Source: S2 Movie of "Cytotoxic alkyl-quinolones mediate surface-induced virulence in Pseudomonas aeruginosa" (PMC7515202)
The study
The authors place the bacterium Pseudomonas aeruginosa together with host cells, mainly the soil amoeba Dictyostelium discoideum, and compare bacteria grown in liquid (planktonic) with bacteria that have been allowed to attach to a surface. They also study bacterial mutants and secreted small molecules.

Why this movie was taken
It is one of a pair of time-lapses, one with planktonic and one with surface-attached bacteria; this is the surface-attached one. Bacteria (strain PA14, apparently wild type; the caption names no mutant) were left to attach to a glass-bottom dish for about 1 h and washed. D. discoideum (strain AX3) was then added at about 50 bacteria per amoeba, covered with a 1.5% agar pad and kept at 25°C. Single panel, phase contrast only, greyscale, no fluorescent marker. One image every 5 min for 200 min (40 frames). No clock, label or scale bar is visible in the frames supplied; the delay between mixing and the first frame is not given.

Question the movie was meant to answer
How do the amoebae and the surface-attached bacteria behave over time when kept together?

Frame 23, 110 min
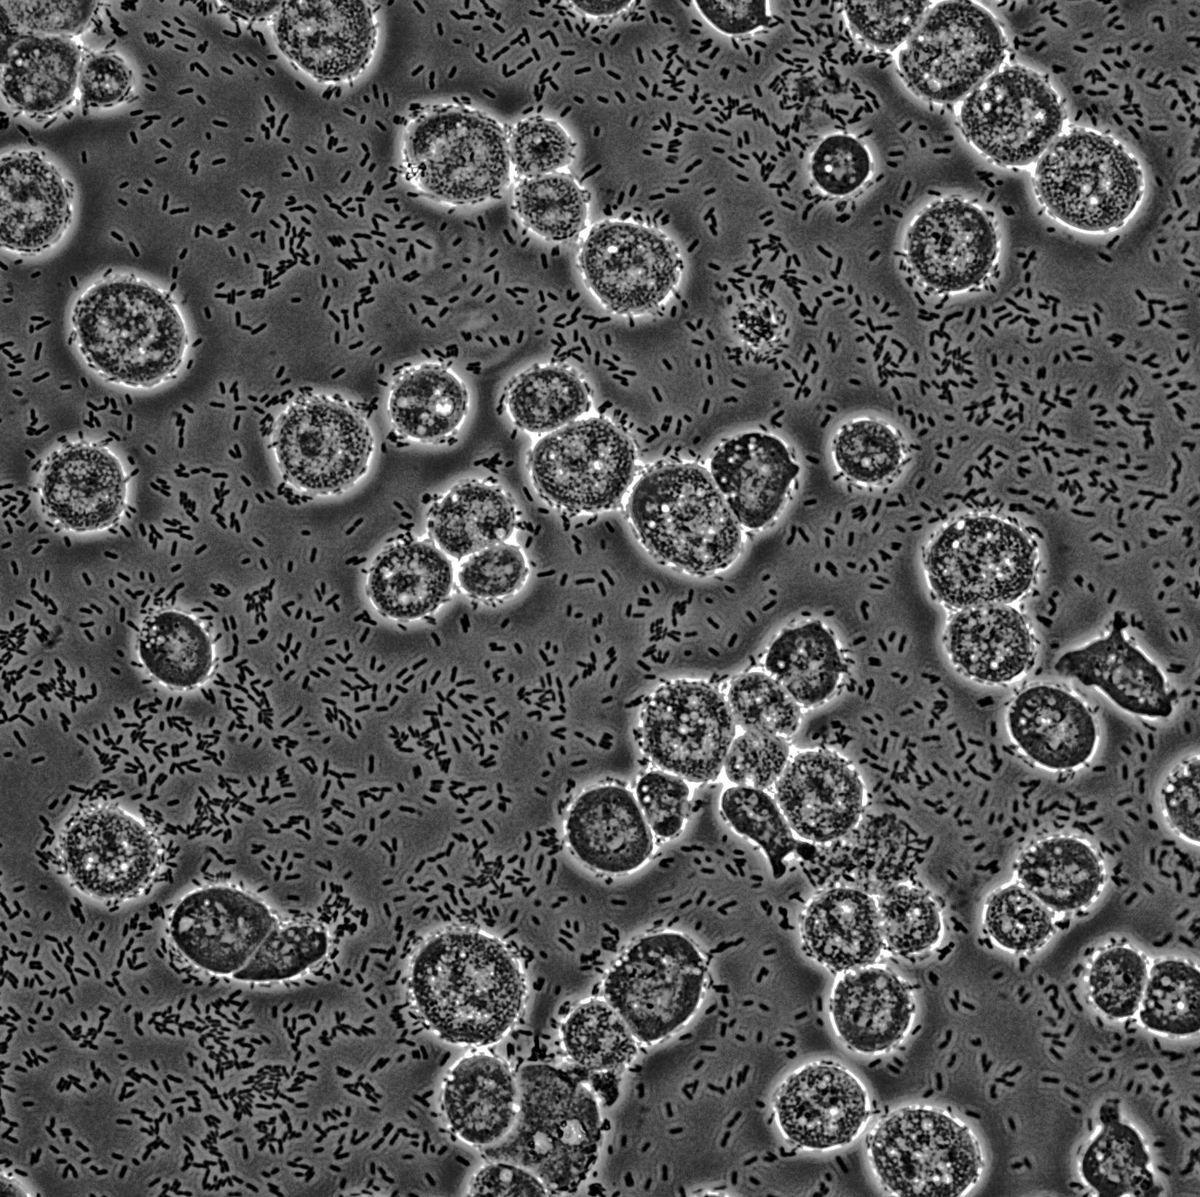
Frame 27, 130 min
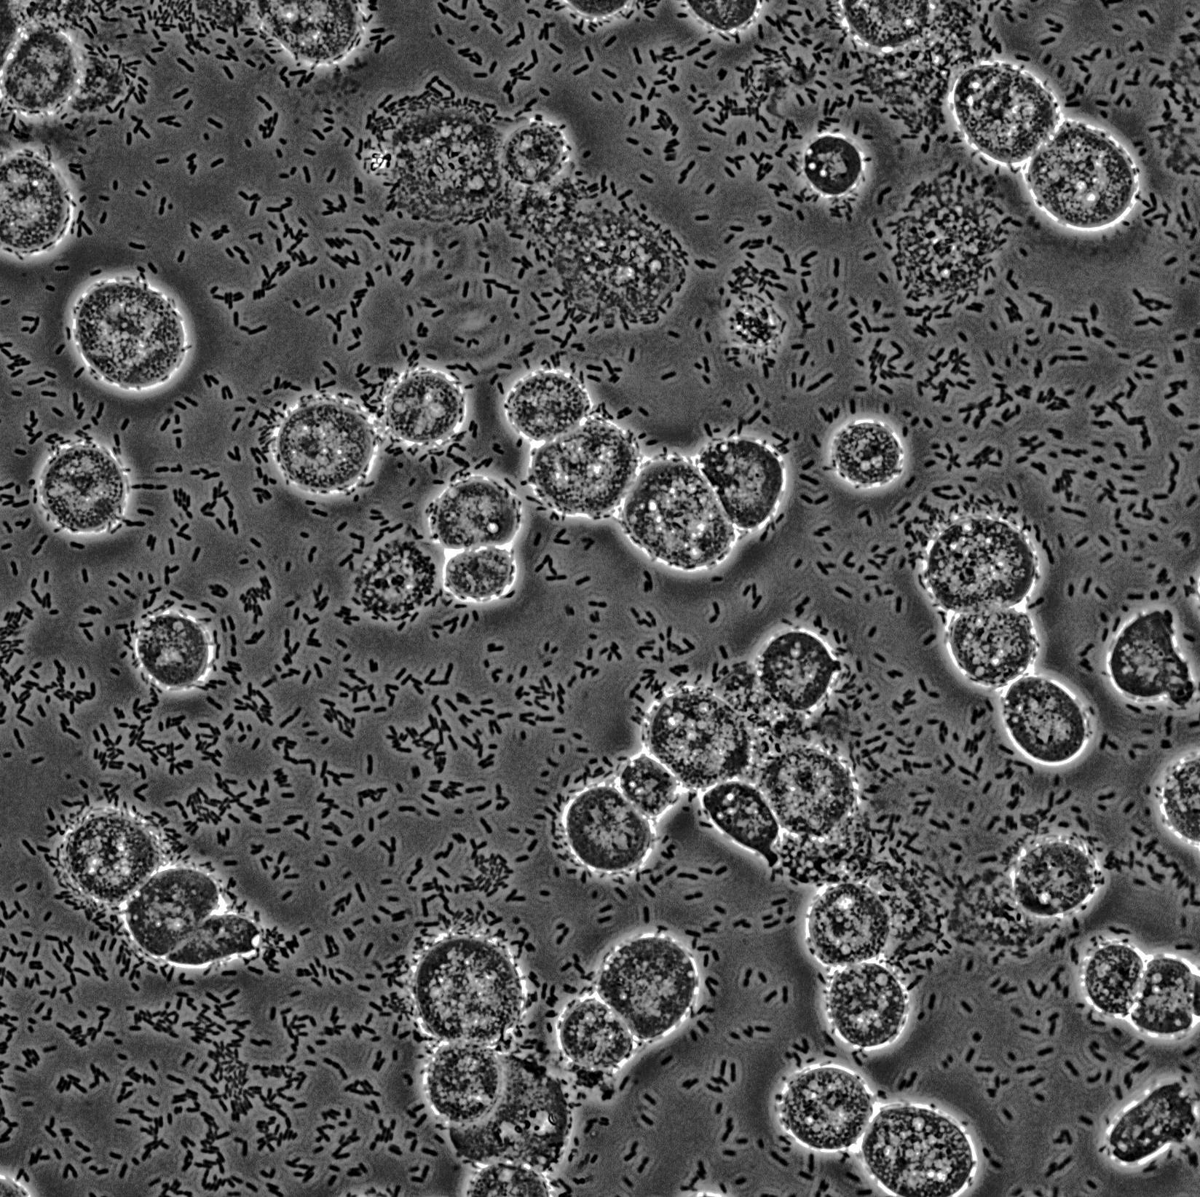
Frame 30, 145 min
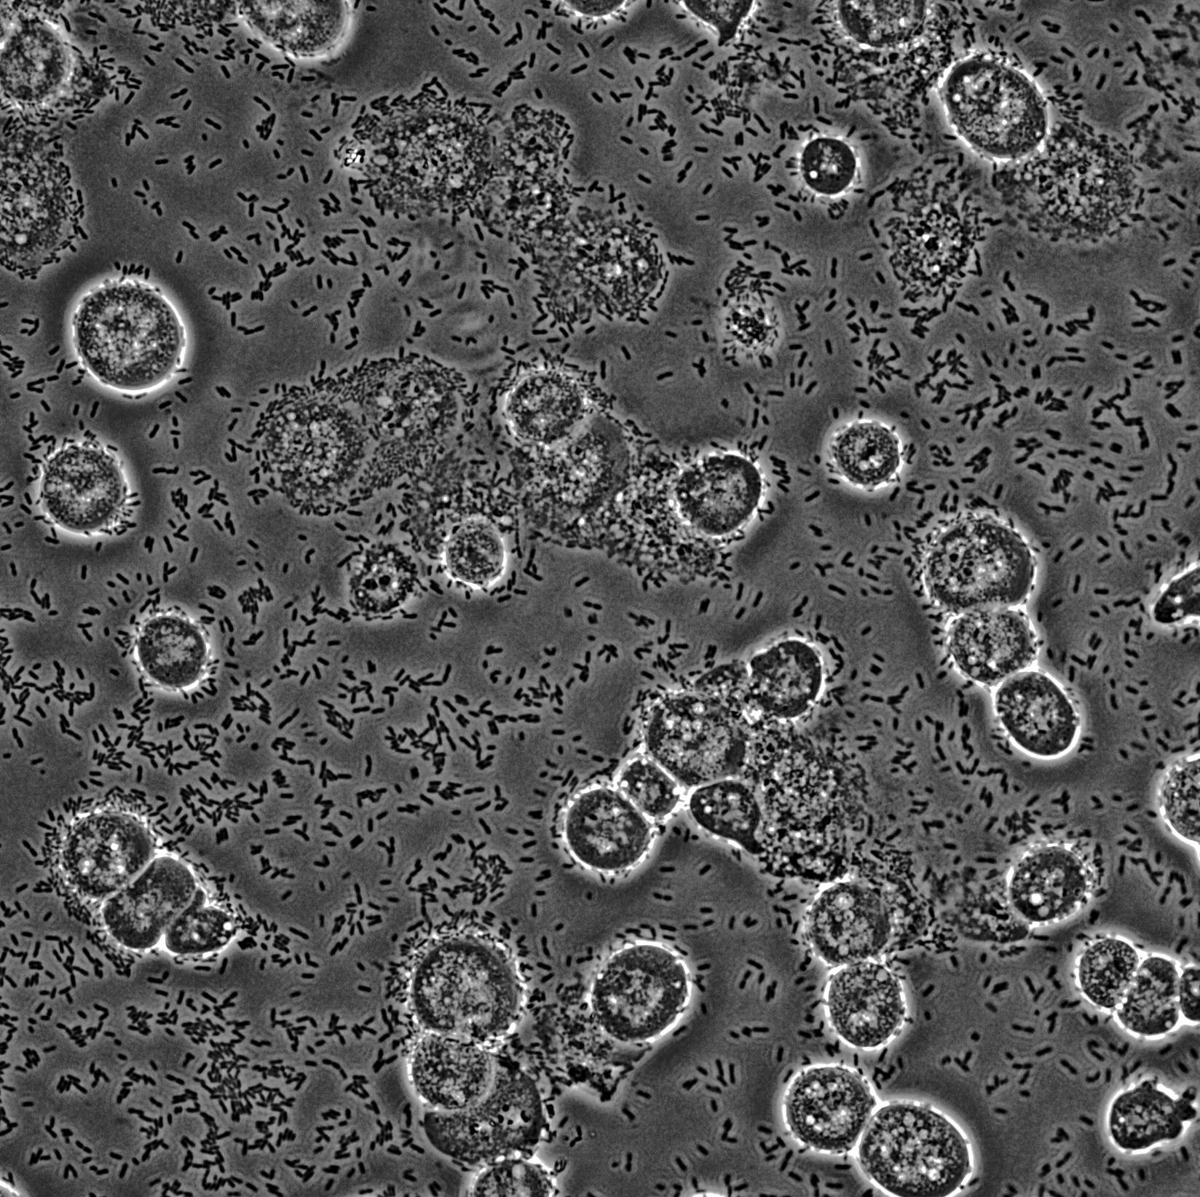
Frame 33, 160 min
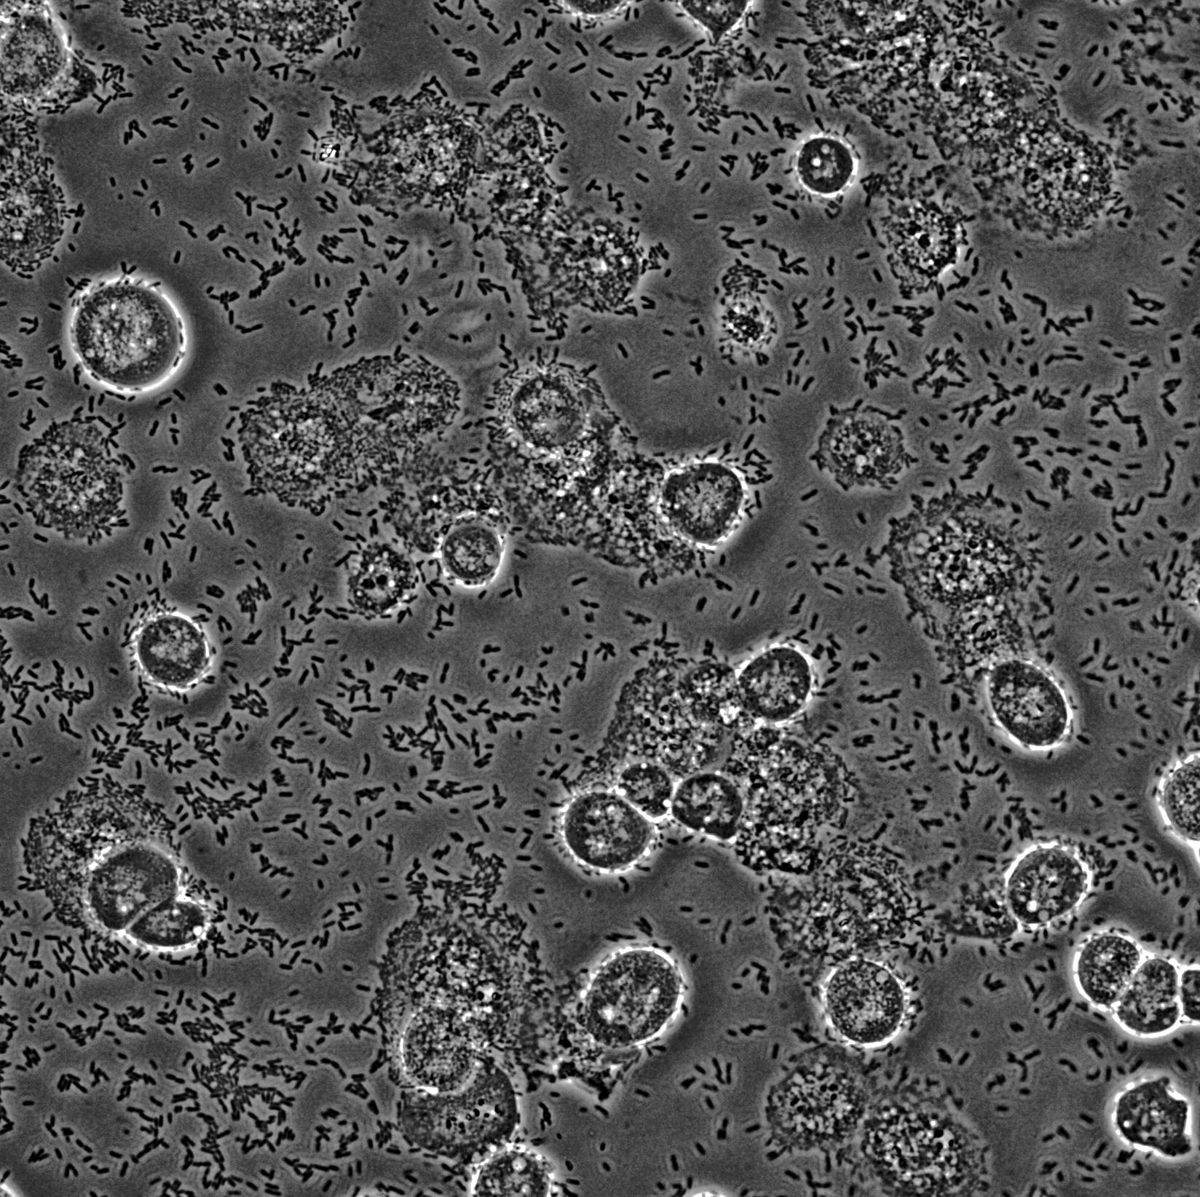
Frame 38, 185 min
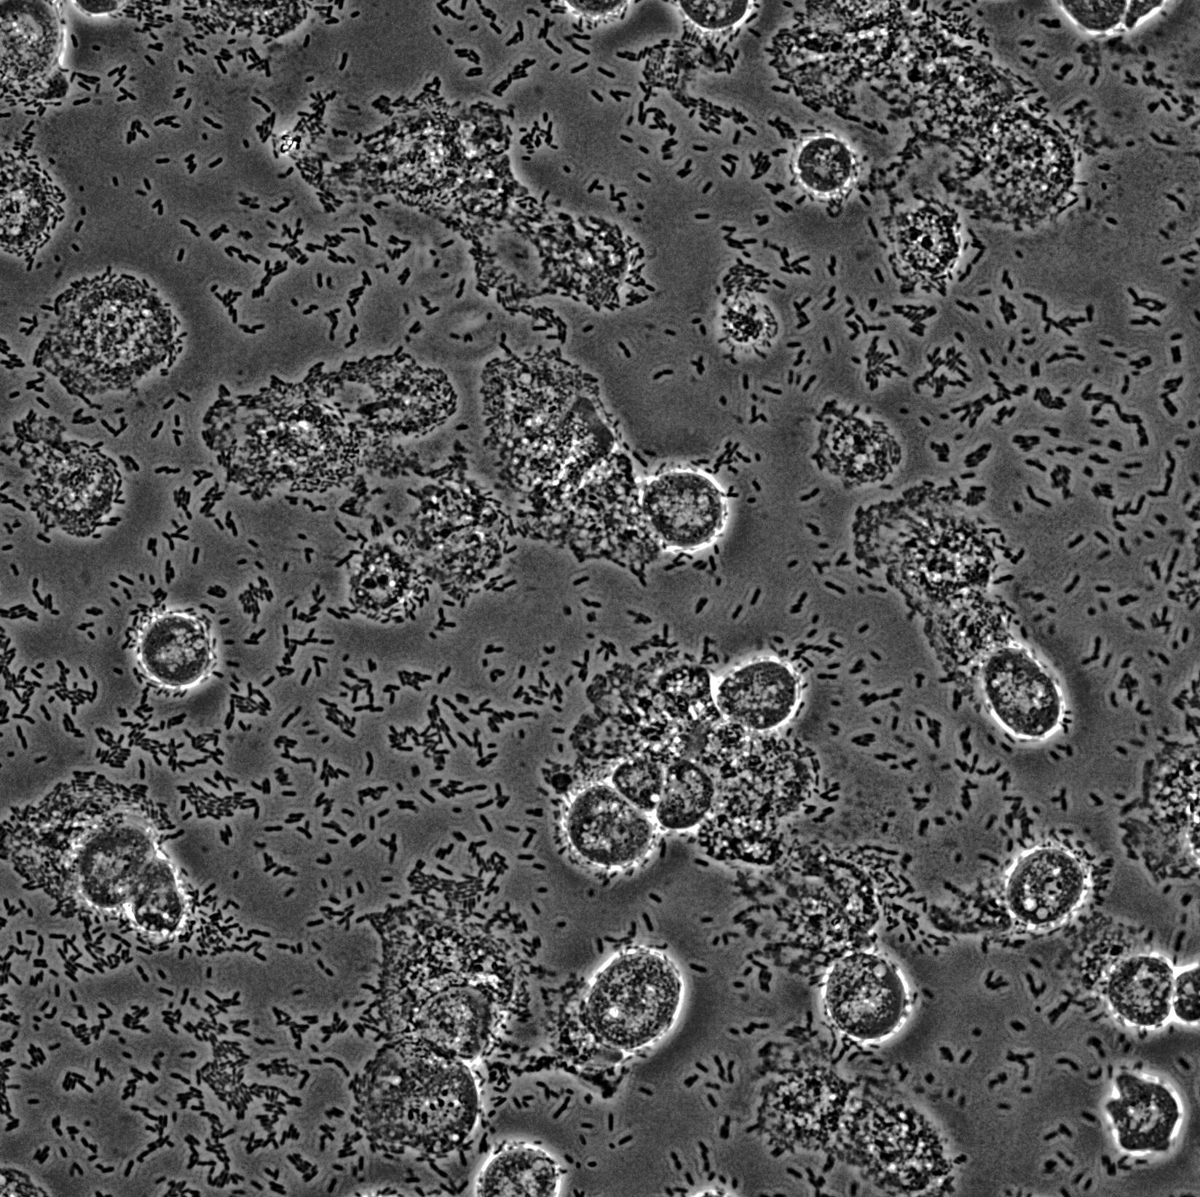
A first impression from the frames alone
A smooth dark crescent appears at one side of the amoeba shortly before it ruptures. Seen: at 140-145 min the granular interior of the top chain cell is set off from a smooth, phase-dark, speckle-free crescent along its lower right, and the cell is a ghost by 150 min. The large left cluster cell has a similar dark patch near its right margin around 130-140 min, before its own loss. The notes describe speckling followed by abrupt rupture, with no step between. Inference: organelles or the cortex may draw away from one side, leaving a bleb-like or detached zone where the membrane later fails. Alternatives are the nucleus, an overlapping neighbour, or a rod-free patch of upper surface. Only two cells show it clearly.

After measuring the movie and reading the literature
Clear rim appears before some amoebae burst
In this one movie, 15 of 36 amoebae photographed just before bursting showed a smooth, granule-free crescent at one edge, and 12 of those 15 crescents faced the right of the picture, so a shared outside cue or a viewing bias, as well as approaching death, may decide where it forms.

The cause of this crescent could not be tested: there is no second movie of dying cells, no membrane or actin marker, and no image between 5 min steps. A simple rim-smoothness measure also fails to tell dying cells from survivors (15 of 36 against 37 of 120 cell-frames, p=0.07). What follows is limited to one field.

Both amoebae named by the first reader do show a smooth, granule-free zone along the right edge before they burst. In shuffled and rotated images I called such a crescent in 15 of 36 cells about to burst, in none of 14 at least 35 min from bursting, and in 3 of 16 survivor images, from two cells. I had seen many of the cells before, so this was only partly blind. Within the same cells, the smoothest rim sector became smoother as rupture approached (p=0.0008), and cells past a fixed cut rose from 2 to 15 of 36 in the last 35 min. Eye and measure agree on 12 of 15 cells. Most dying cells were not called, so the crescent is not an obligatory step.

The first reader missed that the crescents share a side: 12 of 15 lie within 45 degrees of image right (p=4e-6). Two clear examples are isolated cells, which argues against neighbours or old contact patches. In the clearest cells granule texture falls on the right, stays level on the left, and projected area does not grow. However, a weaker rightward lean is already present in survivors and in cells far from rupture, and other dying cells are a little smoother and darker on the right throughout, so part of the direction may be optical.

Mechanical drag is one possible shared cue. All 35 trackable ghosts slid left relative to bacteria on the glass, placing crescents on the trailing side. Yet crescent and non-crescent dying cells drift equally, cells far from rupture also drift later in the movie, and old debris moves much more slowly than most fresh ghosts. I give the drag account about one chance in three.

That the membrane fails at the crescent is untested. The planktonic movie shows no lysis and is no control.

The source-paper passages found say only that motility falls and lysis follows; Figs 1, 3, 4 and S7 do not resolve the zone, and the remaining figures were not opened. The nearest opened paper describes an organelle-free front in living coronin mutants. What remains new is a one-sided clear zone in some rounded amoebae shortly before lysis.

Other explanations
1. Optical or tilt asymmetry setting the apparent side (20%). For: a weak rightward lean exists in survivors and in cells far from rupture, and other dying cells have lower texture and grey level on the right throughout (about 25 vs 28; 70 vs 80). Against: texture falls with time on the right only in crescent cells, and cells in the same frame differ.
2. Organelle-free actin-rich front or rheotaxis-like response to a shared cue (15%). For: shared side, organelle-free look. Against: cells are round and do not advance. No actin marker.
3. Bleb or osmotic swelling with no outside cue (15%). For: right edge moves about 3 px outward. Against: no gain in projected area (height unseen), shared side.
4. Overlapping neighbour or bacteria-free former contact zone (10%). For: in #27 and #32 the zone faces a cell that had just lysed. Against: isolated #8 and #10, and the free edge of #24.
5. Rim smoothness unrelated to death (5%). For: the index fails against survivors (37/120 vs 15/36, p=0.07). Against: survivors' smooth rims are mostly all-round; 0/14 eye calls in cells far from rupture.
6. Nucleus (under 2%). Against: rim-hugging wide arc that grows, same side in most cells.

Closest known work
Nearest opened: PMC13064307 (passages). Coronin-null Dictyostelium carry a broad organelle-free, actin-rich hyaline zone at the front. Same: smooth organelle-excluding zone on one side. Differs: motile mutant steering to chemoattractant, no death. Left as new: a one-sided zone in rounded wild-type cells minutes before lysis, with a mostly shared side.
PMC9037949 (not opened, abstract): blebs from membrane-cortex separation under agarose; motile cells, no death.
PMC7007555 (not opened, abstract): pressure under agarose triggers blebs in Dictyostelium; no death.
PMC3919814 (not opened, abstract): shear-flow-induced motility in Dictyostelium; living motile cells.
PMC12384366 and PMC6994697 (not opened, abstracts): label-free imaging of necrotic or lytic death in mammalian cells; abstracts seen do not mention a one-sided clear zone.
PMC7515202 (source, opened by keyword): lysis only.

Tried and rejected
Crescents always facing a lysed neighbour: rejected (#8 and #10 are isolated). Swelling: no projected-area gain in crescent cells. Rim index as a classifier against survivors: failed. Interior drift as the specific cause: not different in crescent cells. Gel shrinkage with field-wide convergence: background motion shows no position dependence (correlation -0.05 and -0.08). Rigid pad sliding: old debris too slow. Corrected on checking: ghosts moving left are 35 of 35 trackable (not 36); isolated examples are #8 and #10 only, since #12 comes to touch a neighbour.

